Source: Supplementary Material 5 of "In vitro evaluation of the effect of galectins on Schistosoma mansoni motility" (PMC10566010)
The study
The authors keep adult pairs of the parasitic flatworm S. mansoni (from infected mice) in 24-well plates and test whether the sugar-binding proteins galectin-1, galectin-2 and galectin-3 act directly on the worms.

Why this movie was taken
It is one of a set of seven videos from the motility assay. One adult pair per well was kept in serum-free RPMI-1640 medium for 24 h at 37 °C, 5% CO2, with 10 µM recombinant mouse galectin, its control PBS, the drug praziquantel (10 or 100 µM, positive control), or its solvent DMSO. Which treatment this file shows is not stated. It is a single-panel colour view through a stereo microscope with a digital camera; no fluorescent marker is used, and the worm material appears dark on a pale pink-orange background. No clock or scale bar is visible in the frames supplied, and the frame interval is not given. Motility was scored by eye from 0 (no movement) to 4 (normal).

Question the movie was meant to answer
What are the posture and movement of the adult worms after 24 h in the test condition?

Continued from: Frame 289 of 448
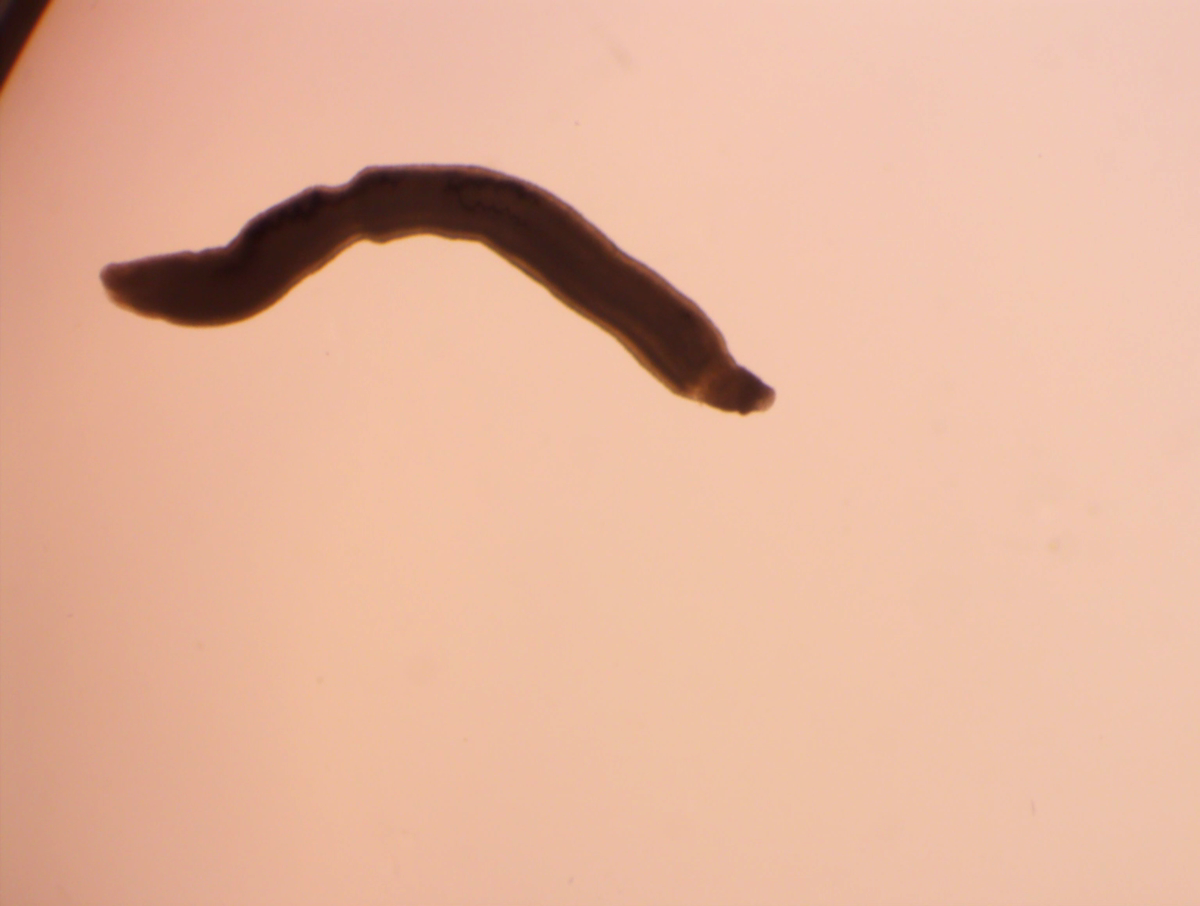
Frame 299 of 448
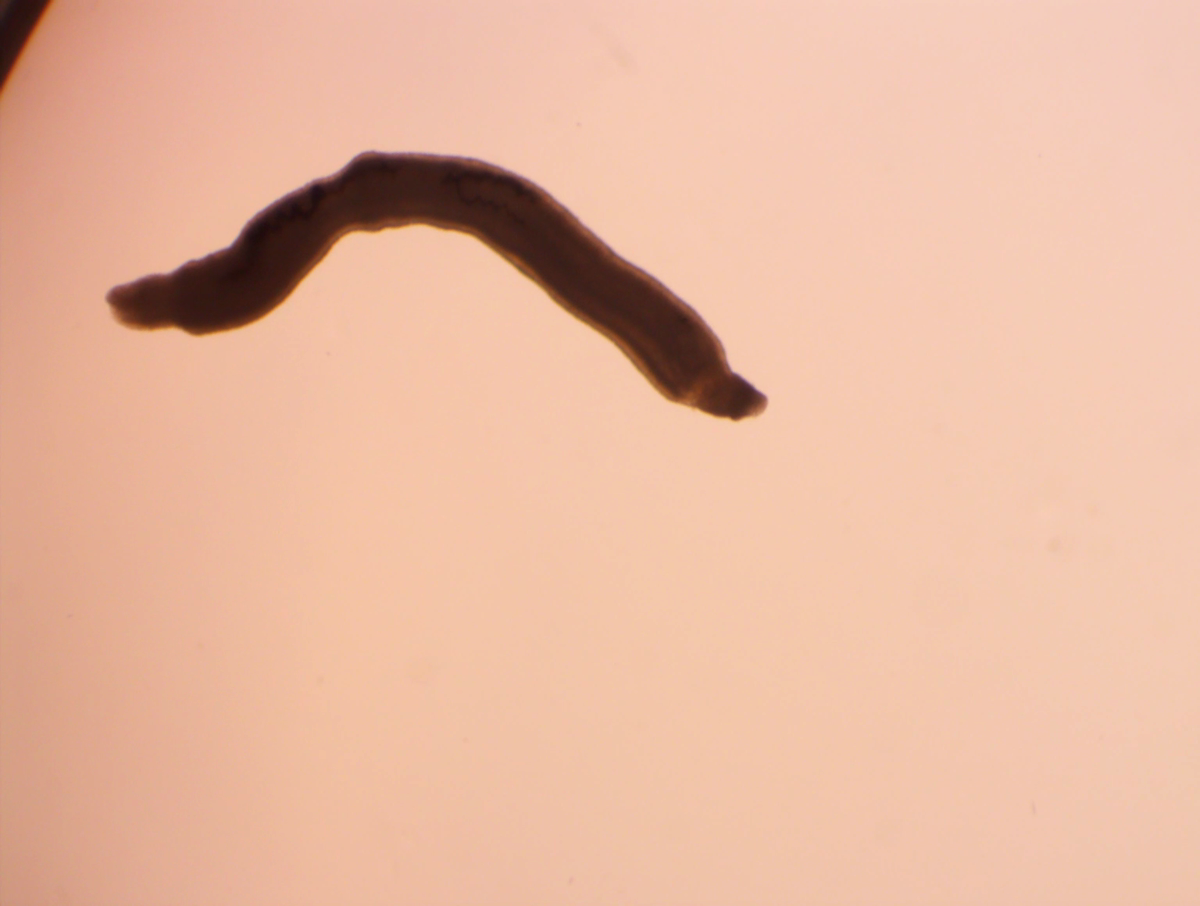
The worm adds a squeeze at the tail to the one it is holding in the trunk, while bending the whole body more steeply, a comparatively brisk change for this animal. The sharp outer notch about a third of the body length from the tail tip widens into a sloping step and its inner indentation broadens, but the segment stays just as narrow. Circular fibres there have therefore probably not relaxed; the squeeze is spreading over a longer stretch and edging tailward. Over the same frames, indentations deepen on both margins near the rear tip until it becomes a small knob, as between frames 54 and 93 and around 153, probably because circular muscle tightens around that segment.

The arch rises, the tail swings inward and the ends draw slightly together, although the body is no shorter. Bending explains this, with longitudinal fibres probably shortening along the inside of the arch. No notch crosses the stretch between the two squeezes, so the tail constriction arises separately or is triggered without a visible link. The forebody changes little, and the worm still does not crawl.

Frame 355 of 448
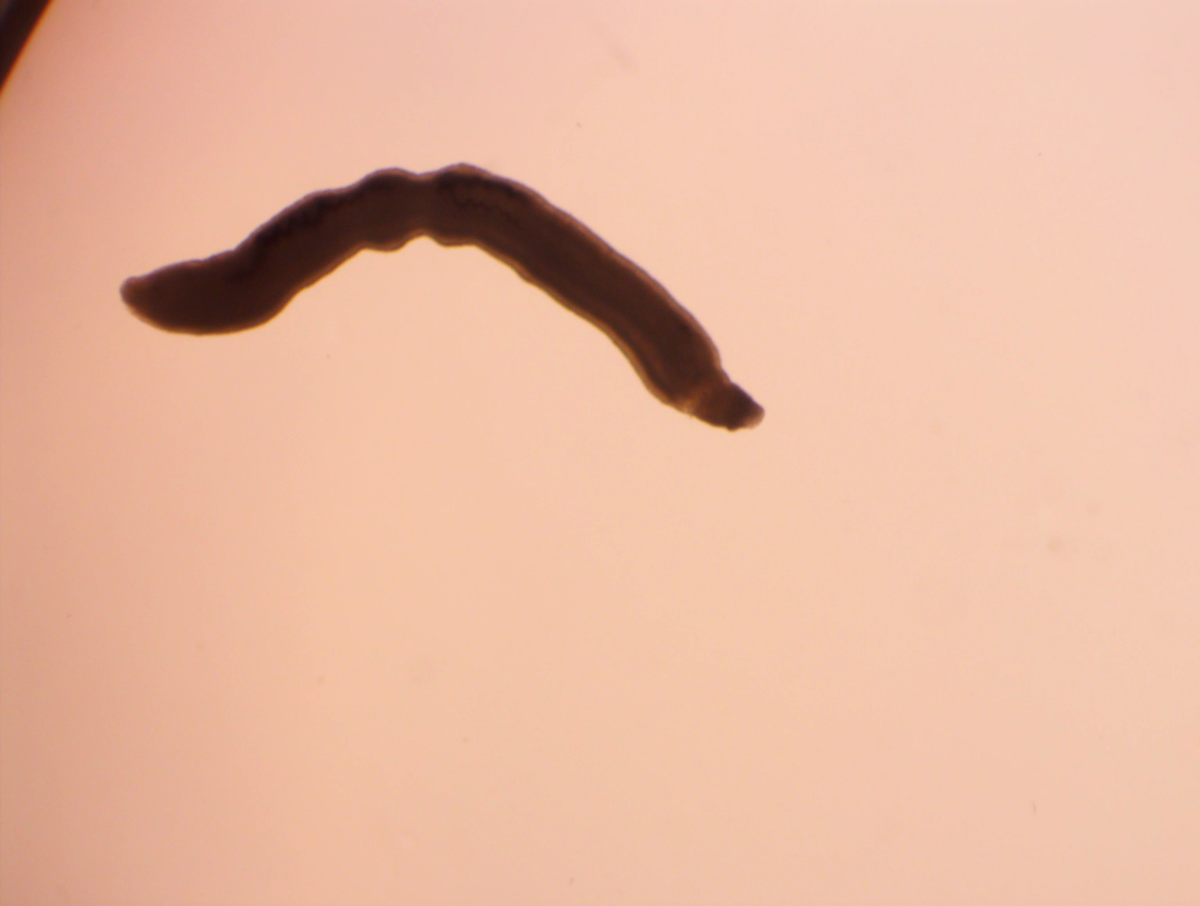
The worm runs several squeezes rearward in succession, so contraction travels along the body wall at both trunk and tail. The waist behind the tail knob stays sharp as it moves toward the tip; the knob shrinks and is gone about halfway through, leaving a smooth, fuller tail. Early in the same period, the broad trunk squeeze re-forms farther back and runs tailward by nearly a tenth of the body length before fading. Circular fibres are probably tightening in sequence toward the rear, with those behind the front relaxing.

A second pair of notches forms ahead of it and shifts tailward by about 6% of body length, then stops about a third of the way from the tail tip and lingers there. Part of that shift may be tissue drawn rearward as the body shortens, since the gut line nearby moves the same way. Late in the interval, a third pair appears quite quickly at the top of the arch and holds. No constriction crosses from trunk to tail tip.

The arch flattens a little and the ends draw slightly together, as the body shortens by about 3%, probably through longitudinal contraction. The forebody barely changes, and without visible net crawling the waves do not propel the worm.

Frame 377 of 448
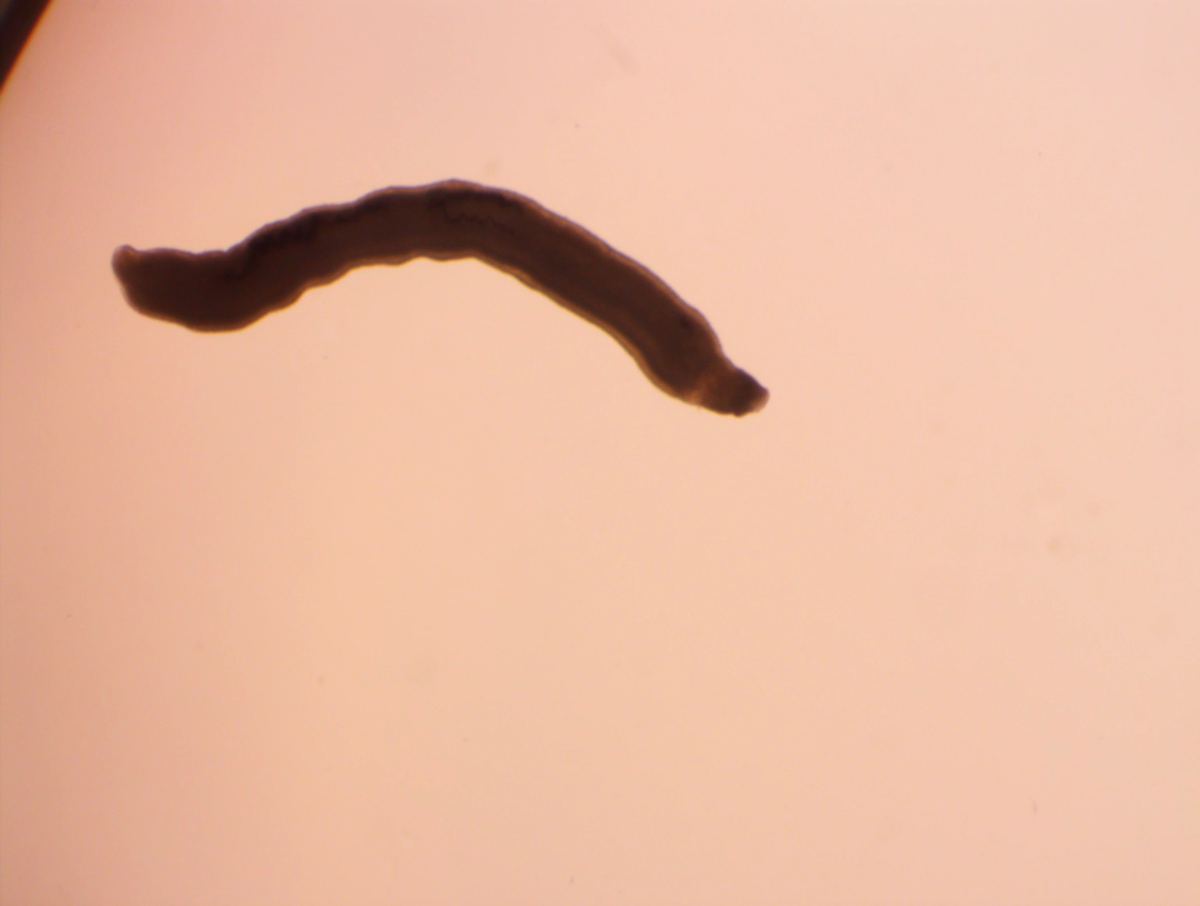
The worm releases the mid-trunk squeeze and again bends its tail outward, so the S-shaped posture of the frame 196–252 period returns. The paired notches at the top of the arch soften gradually where they formed, as circular fibres there probably relax. This squeeze does not run rearward as the preceding ones did, so travelling and stationary contractions seem to coexist.

Meanwhile the arch flattens, the rear outer margin sinks into a deeper step and the tail tip lifts into a small upturned point, mostly in the second half. Longitudinal fibres on the outer side of the rear are probably shortening while those opposite yield. The inner margin just ahead of the tail develops several shallow folds, perhaps weak circular contraction or loose tegument wrinkling as the body changes shape.

The ends move slightly apart because the arch opens, while the body itself becomes slightly shorter, which also fits the folding. The forebody shifts only a little. Muscle control remains reversible, but the worm still bends in place rather than crawling.

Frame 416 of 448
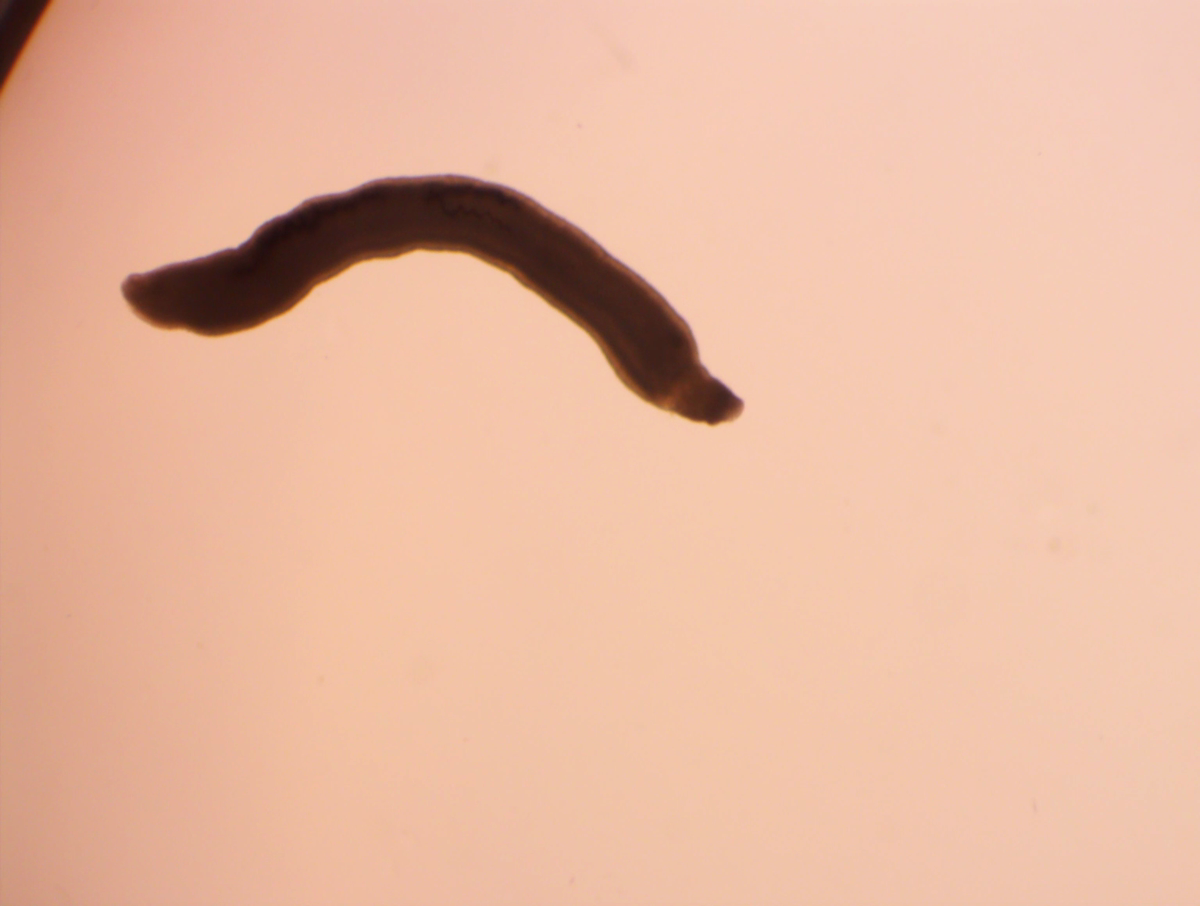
The worm releases the outward bend in its tail and flexes the whole body back into a rounder arch, so the S-shape is again a reversible posture. The upturned tail tip lowers steadily and the rear outer step opens to a gentler slope, probably as longitudinal fibres on that side relax. The shallow folds along the inner margin smooth out over the same period. Their quick loss favours temporary muscle tone or slack tegument over lasting surface damage.

The front half, quiet in the previous two intervals, joins in mainly during the second half: the trunk behind the forebody curves inward and carries the forebody with it. Longitudinal fibres along the inside of the arch are probably shortening, which also fits the ends drawing closer. The forebody itself hardly changes shape, so it seems carried rather than probing. A slight indentation near the narrowing tail tip may be a new weak squeeze. No deep trunk constriction forms, and the worm still bends without crawling.

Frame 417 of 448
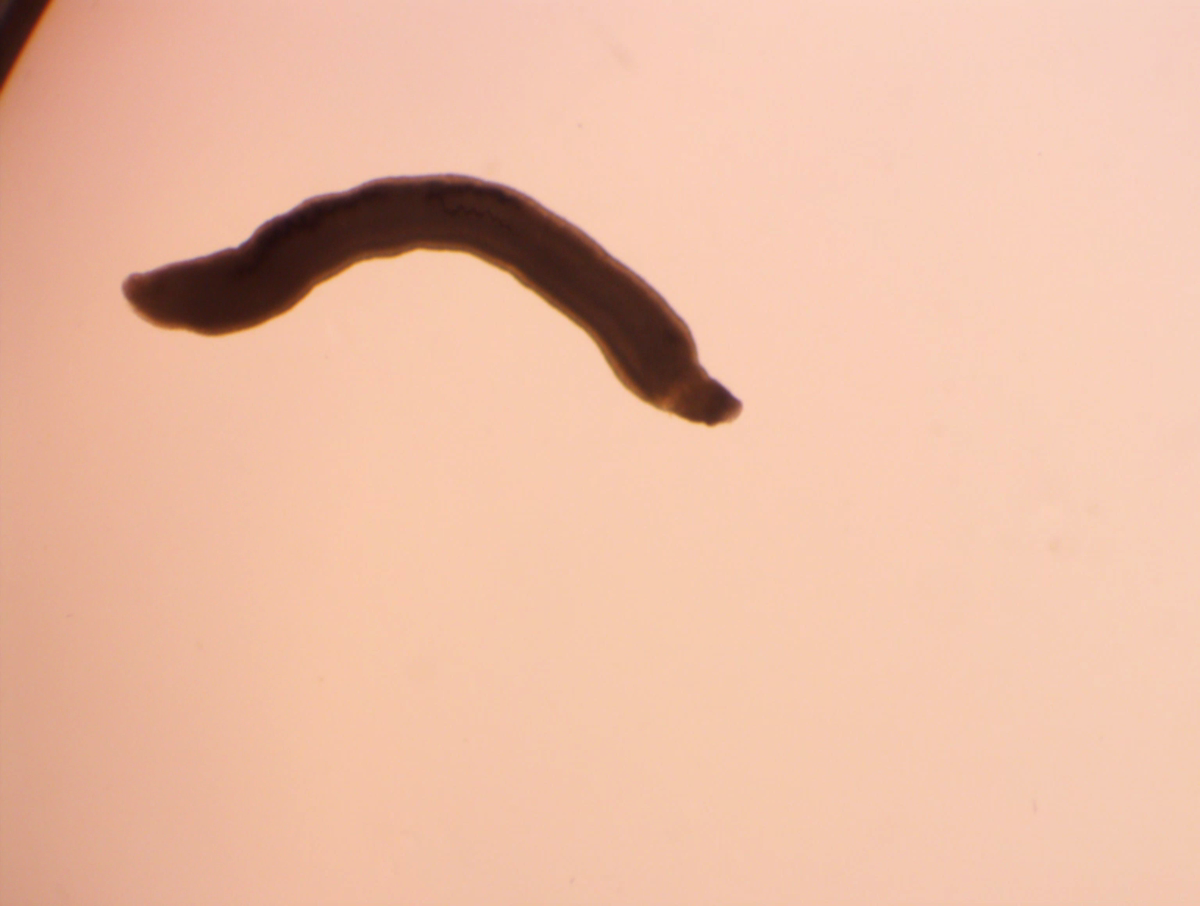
The worm holds its rounded arch, with no clear change in posture over this single-frame step. The trunk margins, the rear outer step, the slight indentation near the tail tip and the forebody all keep their shape, and the tiny inward shift of the forebody tip is too small to count as a new movement. The slight overall brightening is a change in exposure or lighting, not clearing of the tissue.

The body-wall muscle is therefore either holding tension or changing too slowly to show from one frame to the next. No sudden twitch interrupts the bend, which fits the gradual contractions seen so far, but one step is too short to show a pause or paralysis.

A thin, dark, wavy line inside the mid-trunk also stays put. It is probably pigment from digested blood in a gut branch, though whether that gut belongs to the male or to an enclosed female cannot be told here.

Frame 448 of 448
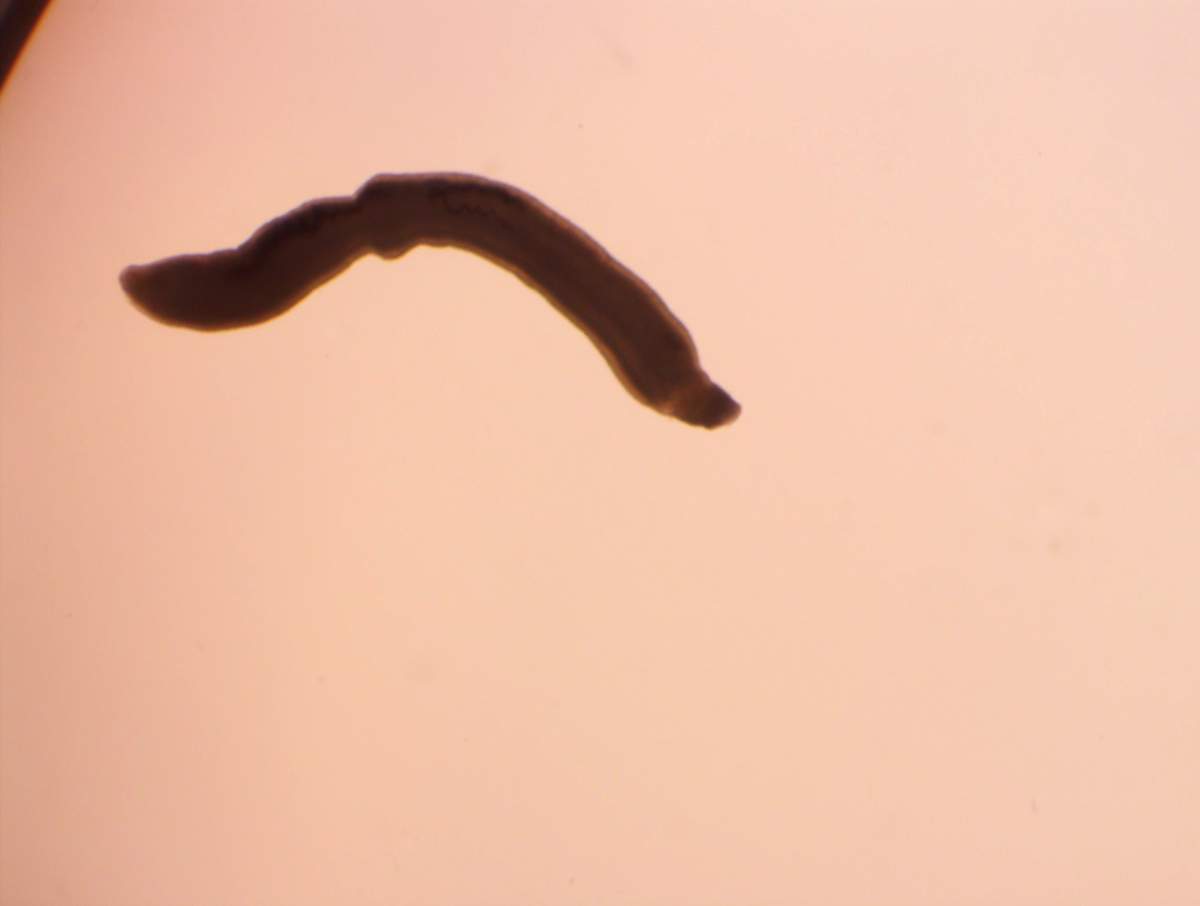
The worm ends the recording by starting another squeeze in its rear trunk, so its body-wall muscle is still active. After little change at first, a small rounded lobe bulges from the inner margin behind the top of the arch. The outer margin opposite then sinks into a step that sharpens up to the last frame. Circular fibres are probably tightening just behind the lobe, slimming that segment and pushing tissue forward against it. The squeeze lies about a third of the body length from the tail tip, where those of frames 93 and 289 also began. Both features deepen in place, but the earlier two also held still at first before moving tailward, so the recording stops too soon to tell a fixed contraction from the start of a wave.

The slight tail-tip indentation, earlier read as a possible new squeeze, smooths away without forming a knob. The tail lifts a little, while the front trunk and forebody hardly change.

Across the movie, slow, reversible contractions, many of them creeping rearward, point to a living worm with subdued motility, neither paralysed nor locked in spasm. They cannot identify the treatment, and the female's condition remains unseen.

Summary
A male schistosome bends and squeezes his body with circular and longitudinal muscle acting against a nearly constant-volume interior; suckers normally provide the grip for crawling. Here one stout worm, probably a male, stays arched and makes small, reversible contractions, many of which travel slowly rearward. Two trunk squeezes form and creep tailward by frame 54. Another starts at 93 and has moved about 7% of body length by 129. Trunk and tail tighten together around 153, and both squeezes run rearward and fade by 196. From 196 to 252 the tail bends outward into a shallow S while a mid-body squeeze forms and nearly stalls. A new trunk squeeze appears by 289 as the S flattens, the tail constricts by 299, and both then run rearward, the tail squeeze off the tip. A mid-body squeeze around 345–377 fades in place. The S returns by 377, reverses into a rounder arch by 416, and a last trunk squeeze is sharpening at 448. Body length varies by only about 4% either side of its mean. The muscle assignments are inferred from outline changes. The worm shifts slightly within the field but never clearly crawls.

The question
The movie answers the question partly. After 24 h in the unstated condition, the visible worm is gently arched, sometimes S-shaped, with a continuous outline and no tight coil. Its bends and notches keep forming and clearing (frames 1, 129, 289, 377, 448), and squeezes travel along trunk (93–129, 299–355) and tail (299–355). It therefore does not score 0, nor does it look locked in the spastic paralysis that praziquantel is known to cause (PMC6901322). Movement appears subdued, perhaps an intermediate score. Of six of the seven videos compared, this worm sweeps the least area for its size, but two others are close, and their treatments are also unstated. The unknown frame interval and unlabelled controls prevent a firm score or a claim of reduced motility. The treatment cannot be identified, and the female's posture and movement are not visible.

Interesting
First, the clear trunk squeezes begin in the rear half, in two stretches: about a third of the body length from the tail tip (before 54, 93, 289, 448) and nearer mid-body (before 54, around 153, 212, 307, 345). Locally excitable regions, or mechanical weak points at the bend, could explain this. I am confident of the places, but unsure why. Tracking width along the body in many worms, then staining nerves and muscle, would test this.

Second, most trunk squeezes travel tailward by about 6–10% of body length and then fade or stall, while two (around 212 and 345–377) hardly move. Tail squeezes slide off the tip in three episodes (54–93, 153–196, 299–355), yet none visibly crosses from trunk to tail. Waves may stall, or trunk and tail may be paced separately. I am confident that they travel, less so of the gap. Timed recordings with and without neuromuscular blockers could separate these.

Third, a step on the rear outer margin persists from frame 1 to 448, though it opens and deepens. It may be a bending hinge, a canal-margin fold or the edge of an enclosed female. I am confident it persists, but its cause is a guess. Separating the pair, or confocal imaging after fixation, would show what lies there.

